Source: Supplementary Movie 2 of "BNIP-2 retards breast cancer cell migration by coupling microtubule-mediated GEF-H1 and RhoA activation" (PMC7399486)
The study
The authors work with MDA-MB-231, a highly migratory human breast cancer cell line, and with HEK293T cells. They change the level of BNIP-2, a protein with a BCH domain, and test its part in Rho signalling, the cytoskeleton and cell migration.

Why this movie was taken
It is part of the description of where BNIP-2 is in the living cell relative to microtubules. MDA-MB-231 cells were transfected with mCherry-BNIP-2 and with GFP-ensconsin, a microtubule marker. No drug treatment or knockdown is mentioned for this movie. Three panels show the same field: left, mCherry-BNIP-2 alone; middle, GFP-ensconsin alone (both in inverted grey, so darker means more signal); right, the merge. Judging by the frames, the merge shows BNIP-2 in green and ensconsin in magenta, the reverse of what the tag names suggest. Spinning-disk confocal imaging, one frame per minute for 40 min (clock printed, 0 to 40 min). Scale bar 20 µm. Whether frames are single planes or projections is not stated.

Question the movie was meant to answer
Where is BNIP-2 in the cell over time, and how does its distribution relate to the microtubules?

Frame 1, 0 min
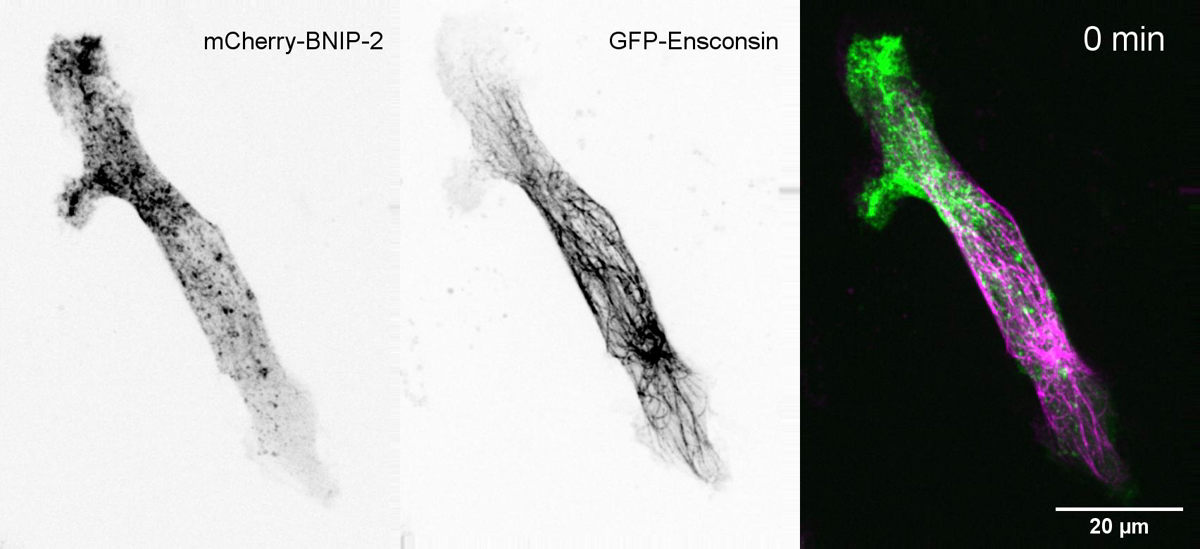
This is a single MDA-MB-231 cell, stretched into a spindle roughly 85 µm long, whose microtubules serve both as scaffold and as tracks for motor-driven cargo. Ensconsin (MAP7) binds along the microtubule lattice and, in other work, helps recruit and activate kinesin-1 [PMC6446838]. BNIP-2 is a scaffold whose BCH-domain family binds Rho GTPases and their regulators [PMC3313917], and its relative BNIP-H binds kinesin light chains [PMC5450233], so microtubules could determine where BNIP-2 acts on Rho and contractility. The movie asks where BNIP-2 sits over time relative to these tracks, with no perturbation.

The cell is already strongly polarised. BNIP-2 is concentrated in one broad end and in a short side protrusion, where its puncta crowd together but ensconsin-marked microtubules thin out or are too faint to resolve. Along the shaft, microtubules run in long parallel bundles with BNIP-2 puncta scattered among them. The two channels are displaced by about 3 µm, so the merge hides part of their relation. With the cell outlines matched, some BNIP-2 in the neck below the broad end runs along filaments, and a compact BNIP-2 cluster sits on the dense knot where filaments converge toward the opposite end, probably the organizing centre. The narrow tip beyond holds few puncta. Plus-end-directed transport could supply the BNIP-2-rich end, though local membrane binding or greater cell thickness could contribute. One frame cannot tell which end leads.

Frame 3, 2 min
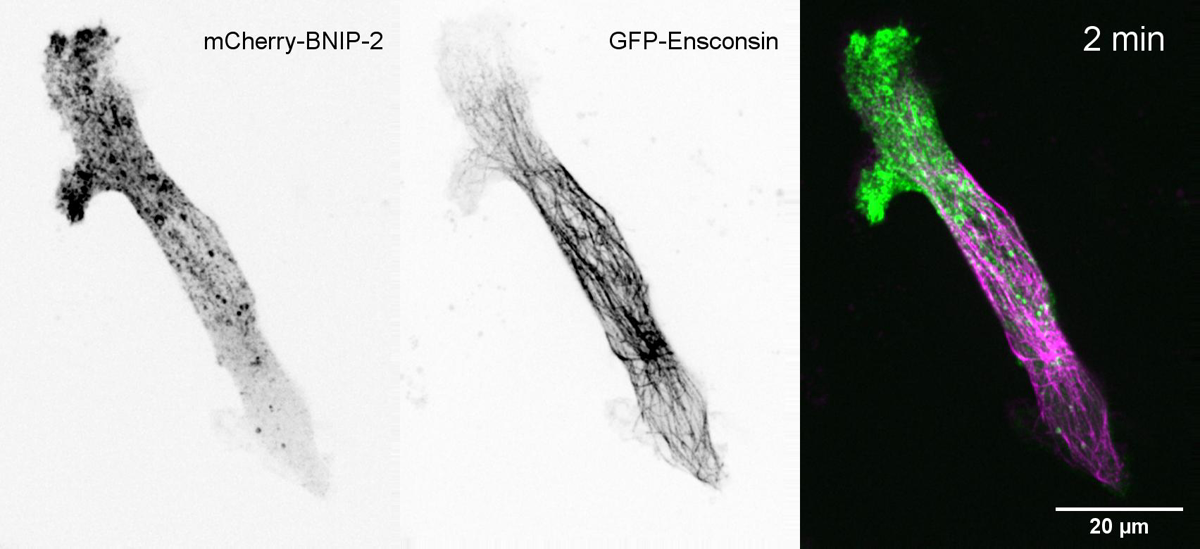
BNIP-2 is being redistributed within minutes while the cell's polarity holds. In the short side protrusion, BNIP-2 was densest at the base and is now packed into the arm out to its tip, which has become darker and more compact. Delivery along microtubules could do this, but so could local clustering or thickening of the arm as it contracts, since few resolvable microtubules enter it.

In the shaft, BNIP-2 puncta change position every minute, too far to match one to one at this sampling. Several lie in rows parallel to the ensconsin-marked bundles, as expected of cargo on tracks, though the narrow shaft alone would also align them. The channels are still displaced by about 2 µm, so puncta that appear beside a filament may lie on it. Some larger puncta look ring-shaped, so part of the BNIP-2 probably sits on vesicle membranes.

The microtubules themselves run straighter through the shaft than at the start. Their dense knot persists and, with the outlines matched, keeps its BNIP-2 cluster, while the narrow end remains poor in BNIP-2. The filaments there rearrange, but the cell body has hardly moved.

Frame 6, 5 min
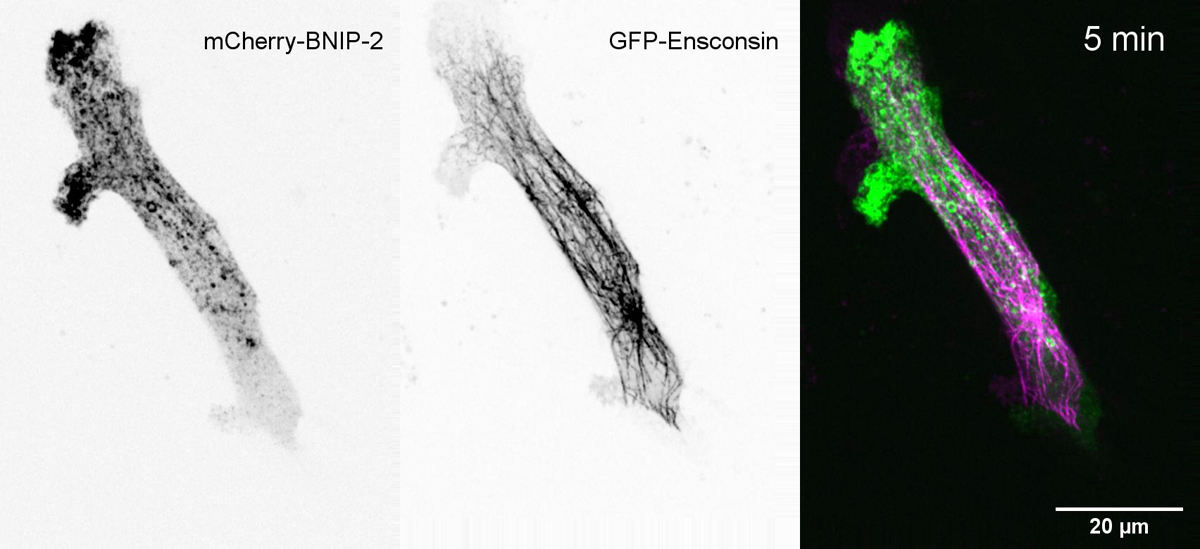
The cell is now pulling in its narrow, BNIP-2-poor end, so that end is behaving as the tail. In the BNIP-2 signal, the tip draws back about 9 µm, nearly all of it between 3 and 5 min, while the broad end and side arm hold their place, so the cell shortens instead of advancing. Beyond the knot, ensconsin-marked microtubules bend and loop near the tip at 4 min, consistent with filaments being compressed as the tail shortens. Actomyosin contraction and loss of adhesion probably drive this, as in other migrating cells, though neither is labelled.

At the broad end, BNIP-2 gathers into a denser patch at the far edge, while microtubules become slightly better resolved farther into that end, through growth or a change in focus. Delivery along them is thus plausible but unproven. Ring-shaped BNIP-2 structures persist in the shaft, supporting a vesicle pool. The ensconsin image is now displaced by about 5 µm, the largest offset so far, so the merge cannot be read directly. With the outlines matched, BNIP-2 forms strands along filaments in the neck and keeps its compact cluster on the knot, which favours an organizing centre.

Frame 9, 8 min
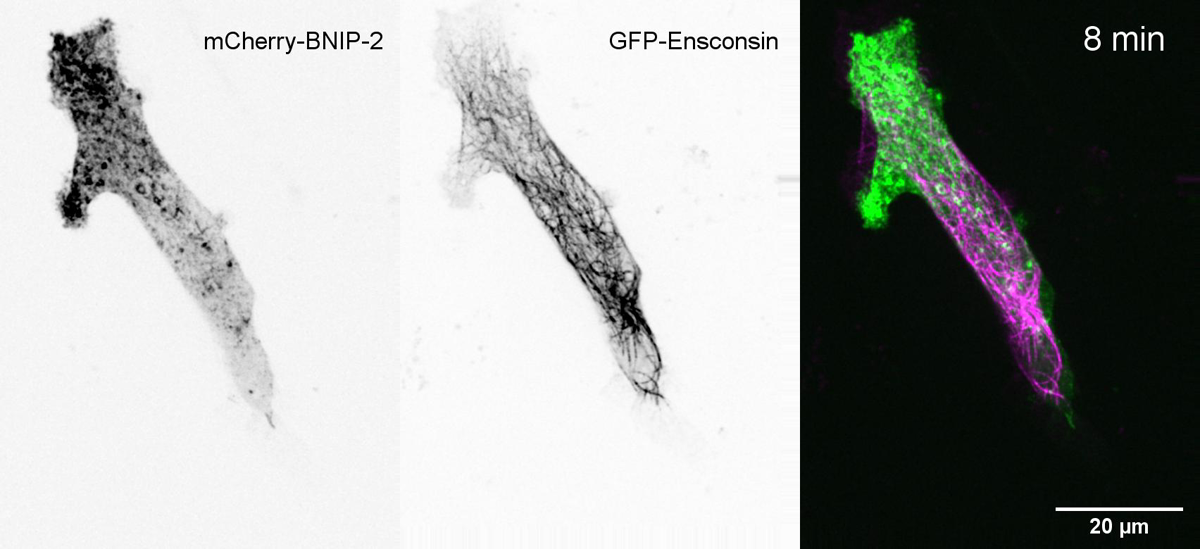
The cell keeps hauling in its tail, and its microtubule array is now deforming too. In the BNIP-2 signal the tail sheds its small side lobe and tapers to a thin thread, probably a retraction fibre still anchored to the substrate, while its end draws in roughly another 5 µm. Microtubules beyond the knot first bow into a closed loop at 6 to 7 min, then collapse into a narrow bundle. In the shaft, straight parallel bundles give way by 8 min to wavy, crossing filaments, as expected if shortening buckles them, though motor forces could also bend them.

BNIP-2 spreads from its edge patch through the broad end to the base of the side arm, which narrows, while the lower shaft keeps fewer distinct puncta. Forward transport could explain this, but so could cytoplasm squeezed forward or thickening of that end. Microtubules now reach the edge between the broad end and arm, so tracks exist nearby. The broad end still does not advance, so rear retraction remains uncoupled from net migration.

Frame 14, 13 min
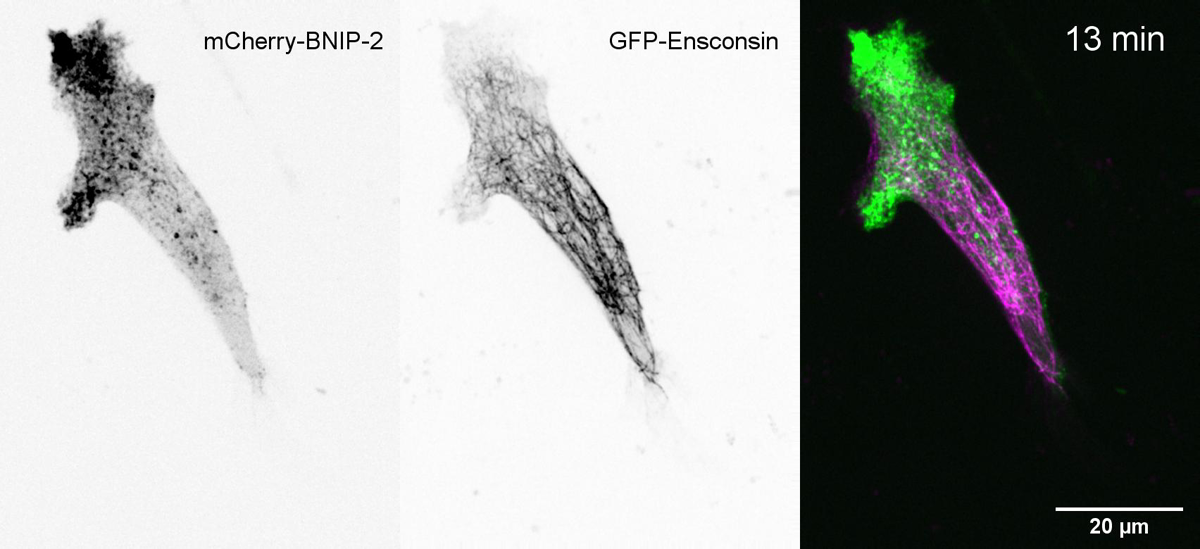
Tail retraction continues but slows, and the microtubules relax from their buckled state. The BNIP-2-marked tail end draws in about 6 µm, spread over the five minutes, as its thread disappears, probably because the last adhesions released. The ensconsin-rich knot becomes a bowed loop at 10 to 11 min and loosens into an open mesh by 12 min, then filaments converge again by 13 min. Its BNIP-2 cluster weakens and breaks into separate puncta over the same minutes. The organizing centre may have been pulled out of shape or out of focus, but a compressed crossing of bundles is not excluded. Either way, BNIP-2's gathering there appears to depend on the filaments converging.

At the broad end, BNIP-2 condenses again at the far edge, while the side opposite the arm pushes out a small BNIP-2-containing lobe. Judged against debris on the substrate, the far edge also creeps forward by about 1 µm. Ensconsin remains faint there, so BNIP-2 enrichment does not simply follow microtubule density; delivery followed by retention at membranes would fit, as would local thickness. Shaft puncta still relocate every minute among the bundles. The channels are coming back into register, to within about 1.5 µm, but attachment is still unproven.

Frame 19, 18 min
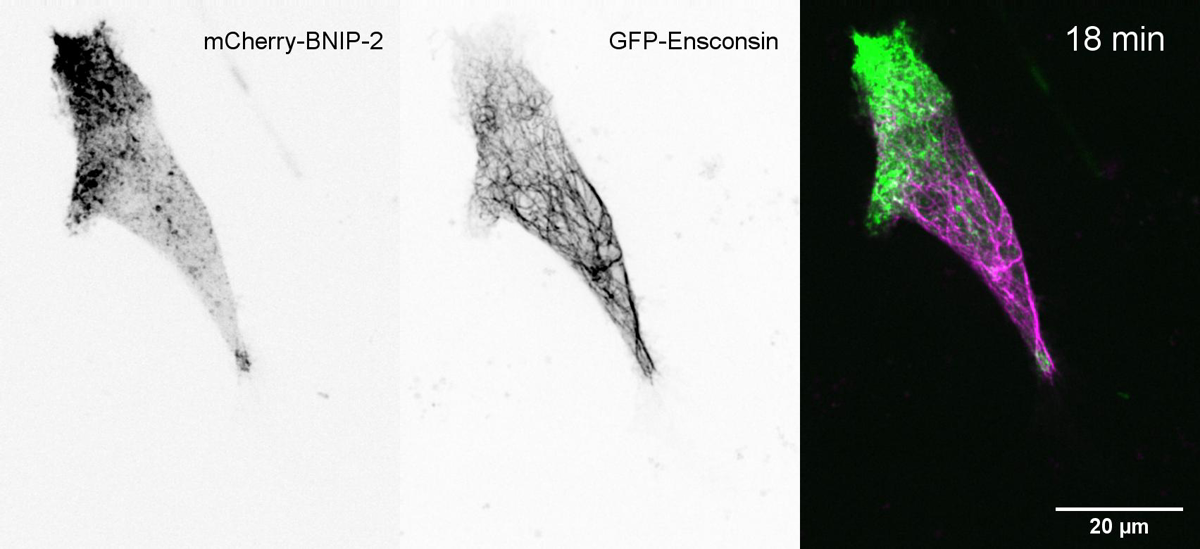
The cell is still compacting from its rear, more slowly now, by about 4 µm, while the far edge of the broad end creeps forward about 1 µm against the substrate. BNIP-2 extends its enriched zone from that edge down the side leading to the arm. The angle between arm and shaft fills in as the arm thins into a corner, so this protrusion is being absorbed. The small lobe on the opposite side flattens by 18 min without becoming a sustained front.

A compact BNIP-2 cluster appears at the previously BNIP-2-poor tail tip at 16 min and strengthens through 18 min. Ensconsin-marked bundles reach this tip, so transport could supply it, but membrane folding as the tail draws in would also concentrate BNIP-2. Enrichment is therefore not exclusive to the broad end.

Microtubules resolve farther into the broad end, with curls there by 18 min, providing possible tracks. The channels now coincide to within about 0.5 µm, and near the old arm BNIP-2 overlaps some of these filaments. In the shaft, the relaxation was brief: bundles converge clearly again at 16 min, then bow into loops at 18 min, probably under renewed compression, and BNIP-2 at the convergence is only a few puncta.

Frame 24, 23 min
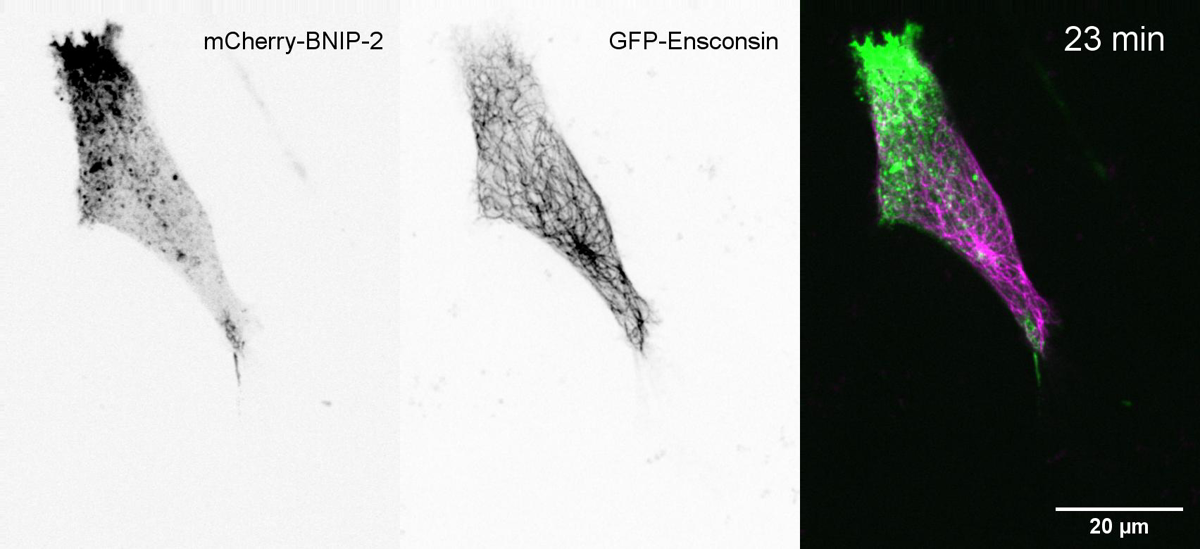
The microtubule array regains a clear radial focus, and BNIP-2 gathers on it again. From 19 to 20 min, ensconsin-marked filaments radiate from the focus like an aster, which persists through 23 min as the surrounding loops open, and a compact BNIP-2 cluster re-forms there and strengthens. The focus follows on continuously from the earlier knot, which supports an organizing centre, probably the centrosome, though no centrosome marker is present. BNIP-2 there may sit on pericentrosomal vesicles.

The arm shortens into a corner, and its dense BNIP-2 breaks into sparser, discrete puncta. The far-edge pool stays about as dense as before, so losing the arm's share leaves BNIP-2 more sharply confined to that edge. The edge becomes jagged with short projections by 23 min and has gained about 2.5 µm on the substrate since the start, so this end has been a slow front while the rear did most of the moving. Outward transport and retention could maintain the pool, as could local membrane ruffling or thickening.

The tail body draws in about 4 µm, leaving a BNIP-2-positive thread with no resolvable microtubules, probably a retraction fibre. BNIP-2 there likely follows membrane pulled out by retraction.

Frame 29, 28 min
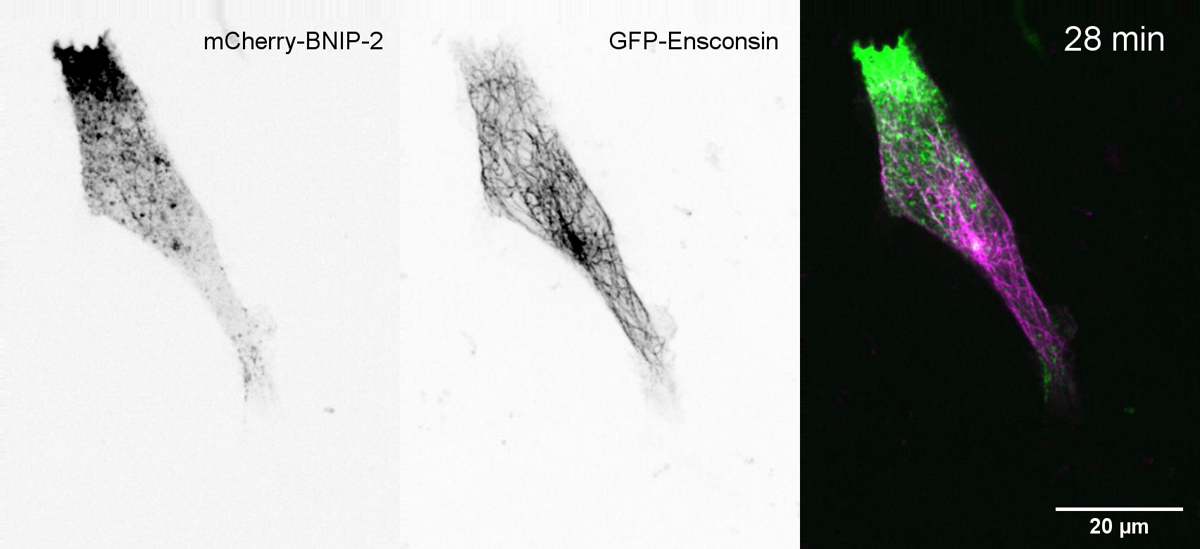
BNIP-2 now gives its clearest sign of following microtubules. From 25 min, ensconsin-marked filaments between the far edge and the radial focus carry BNIP-2 along their length, most clearly as one long straight line at 26 min, and several remain at 28 min. The channels are now in register, so this overlap can be read directly; similar but subtler overlap was already present in the earlier frames once the outlines are matched. The brighter bundles near the tail stay largely free of BNIP-2, which argues against simple bleed-through. Association therefore looks selective, probably through motors or vesicles, but direction of transport is unresolved.

The far-edge pool stays dense without advancing and draws together at 28 min, when its depth falls from about 15 to 12 µm. The old arm's puncta thin out and its corner smooths.

The tail stops retracting and spreads again: a thin, BNIP-2-poor lamella appears beside it from about 24 min, the retraction fibre fades by 28 min, and faint membrane fans about 6 µm beyond the earlier tip. Resolvable microtubules stop short of this new membrane, so it probably spreads by actin-based protrusion, perhaps after local contractility eased. The focus persists, broadening by 28 min, and keeps its BNIP-2 signal, favouring an organizing centre.

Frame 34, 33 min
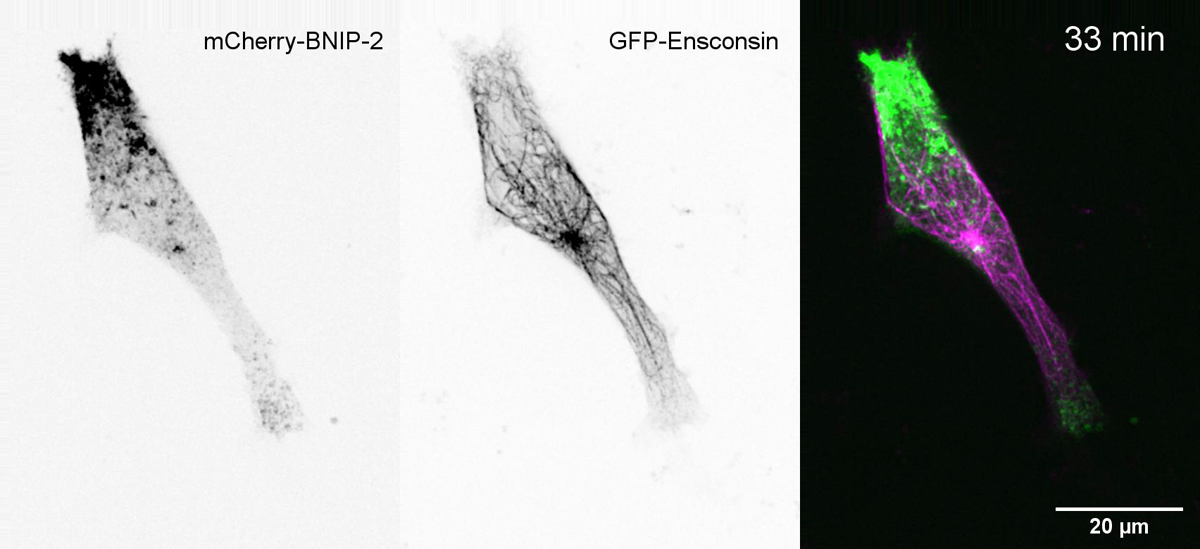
The cell is building a new protrusion at its former tail while its BNIP-2-rich end stands still. The tail pad spreads about 4 µm farther over the substrate by 33 min, so it has regained about 10 µm since 25 min, and the cell lengthens again to about 71 µm. BNIP-2 puncta gather in the pad from 29 min, beyond most resolvable microtubules, suggesting a membrane or vesicle pool rather than lattice binding.

At the far edge, BNIP-2's pool fluctuates without lasting growth. Compact at 28 to 29 min, it reaches back to about 15 µm from the edge at 30 min, its depth a few minutes earlier, and by 33 min has broken into clumps, with a patch along the side opposite the old arm. Retrograde vesicle movement, uptake from ruffling membrane, pile-up of incoming cargo or local thickening could each do this. Filament-like BNIP-2 is less obvious from 31 min, but at 33 min the channels are again displaced by about 1.5 µm, and with the outlines matched BNIP-2 still follows microtubules about as closely as at 28 min. The association therefore probably weakens only briefly.

The radial focus sharpens by 33 min into a clear aster with its compact BNIP-2 cluster, strengthening the organizing-centre reading. After moving toward the broad end for half an hour, it now hardly moves over the substrate.

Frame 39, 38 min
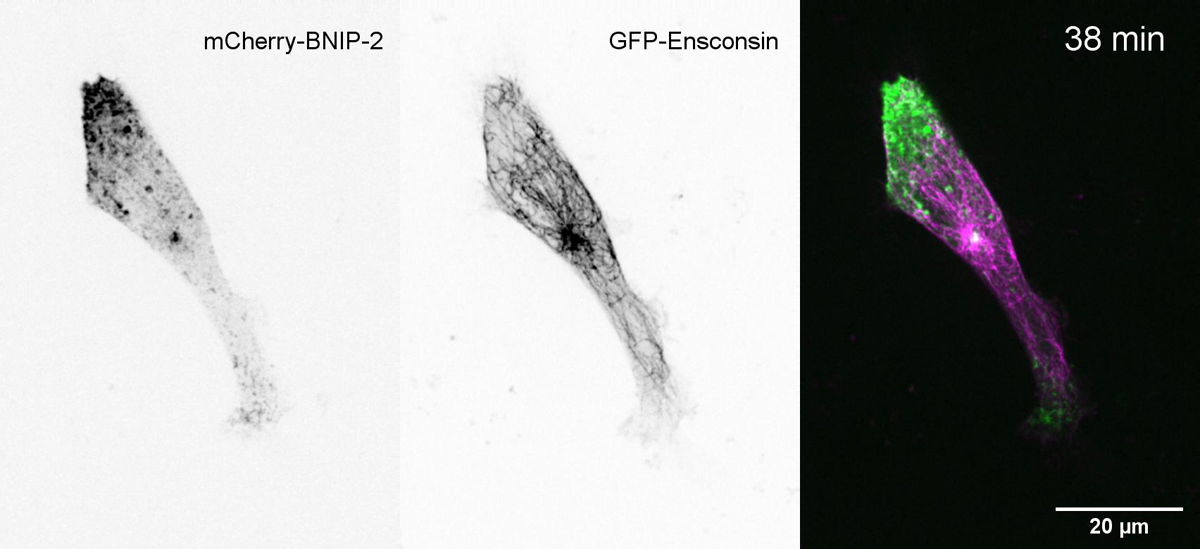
The cell reverses its polarity by pulling in its BNIP-2-rich end, so high BNIP-2 does not mark a stable leading edge. From 34 min the far edge draws back about 10 µm over the substrate in five minutes, roughly 2 µm per minute, and loses its jagged corners. The former tail keeps its gained ground and adds 2 to 3 µm, sending out thin lobes from 35 min, and a ruffle appears along the shaft beside it by 38 min. The radial focus turns round too, shifting about 2.5 µm toward the former tail. Front and tail are therefore exchanging roles. Local Rho-driven contraction could explain the retraction, but Rho activity is not reported here.

As that end withdraws, its dense BNIP-2 pool shrinks to less than half its area and breaks into puncta, through dispersal, unloading or a change in thickness. Ensconsin near the edge roughly doubles over the same minutes, as microtubule-rich cytoplasm is drawn up to it or microtubules grow in. Filament-like BNIP-2 is clear again at the old arm's corner, overlapping ensconsin-marked microtubules most plainly at 36 min, and the association remains strong at 38 min. The BNIP-2 cluster at the aster's focus persists, compact and about as intense as at 30 min, as expected if vesicles are held near the centrosome, perhaps by minus-end-directed transport.

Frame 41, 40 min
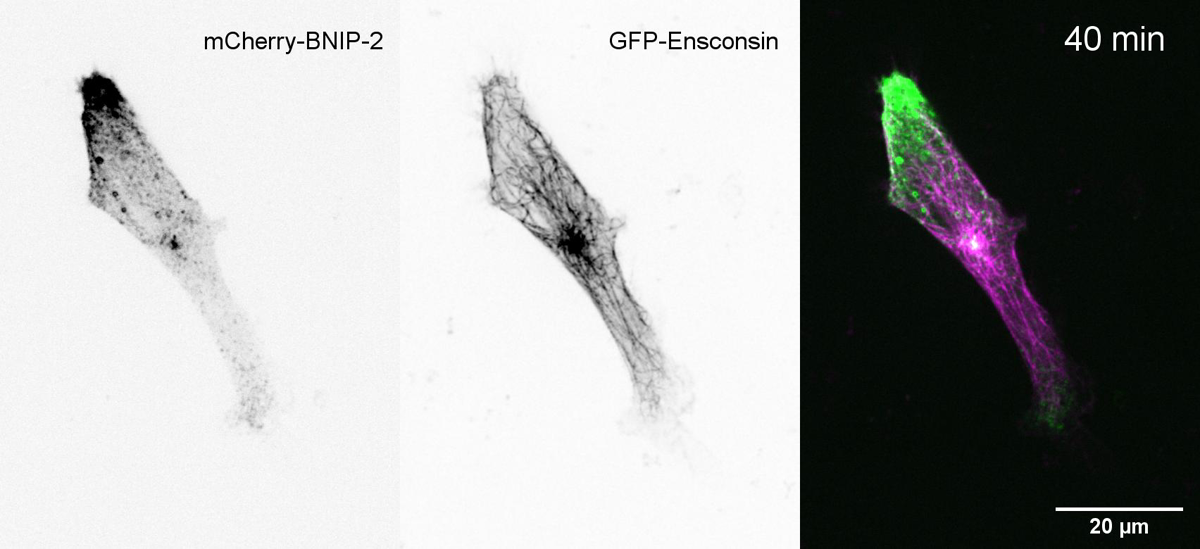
BNIP-2 snaps back into a compact cap at the far edge, so the dispersal I described at 38 min was brief. Its scattered clumps thin out below the tip at 39 min, and by 40 min a dense cap fills roughly the last 7 µm. Microtubules now run into the cap and along its margins, where ensconsin was barely detectable at the start, so tracks to this site exist. Rapid outward transport and capture could gather BNIP-2 this way, but so could thickening as this end narrows. The tip itself barely moves, so its retraction has paused, while the aster's focus shifts slightly farther toward the former tail.

Beside the aster, on the side opposite the old arm, the cell pushes out a faint flap at 39 min that becomes a pointed lobe with ensconsin signal by 40 min, while the ruffle farther down the shaft subsides. Protrusive activity is therefore shifting between sites without a stable front.

BNIP-2 stays at the aster's focus and on ring-shaped vesicles near the old arm's corner, and overlaps some filaments along the cell margins. Overall, it behaves as a mobile, probably vesicular pool that partly overlaps microtubules rather than coating them; its transport direction remains unresolved.

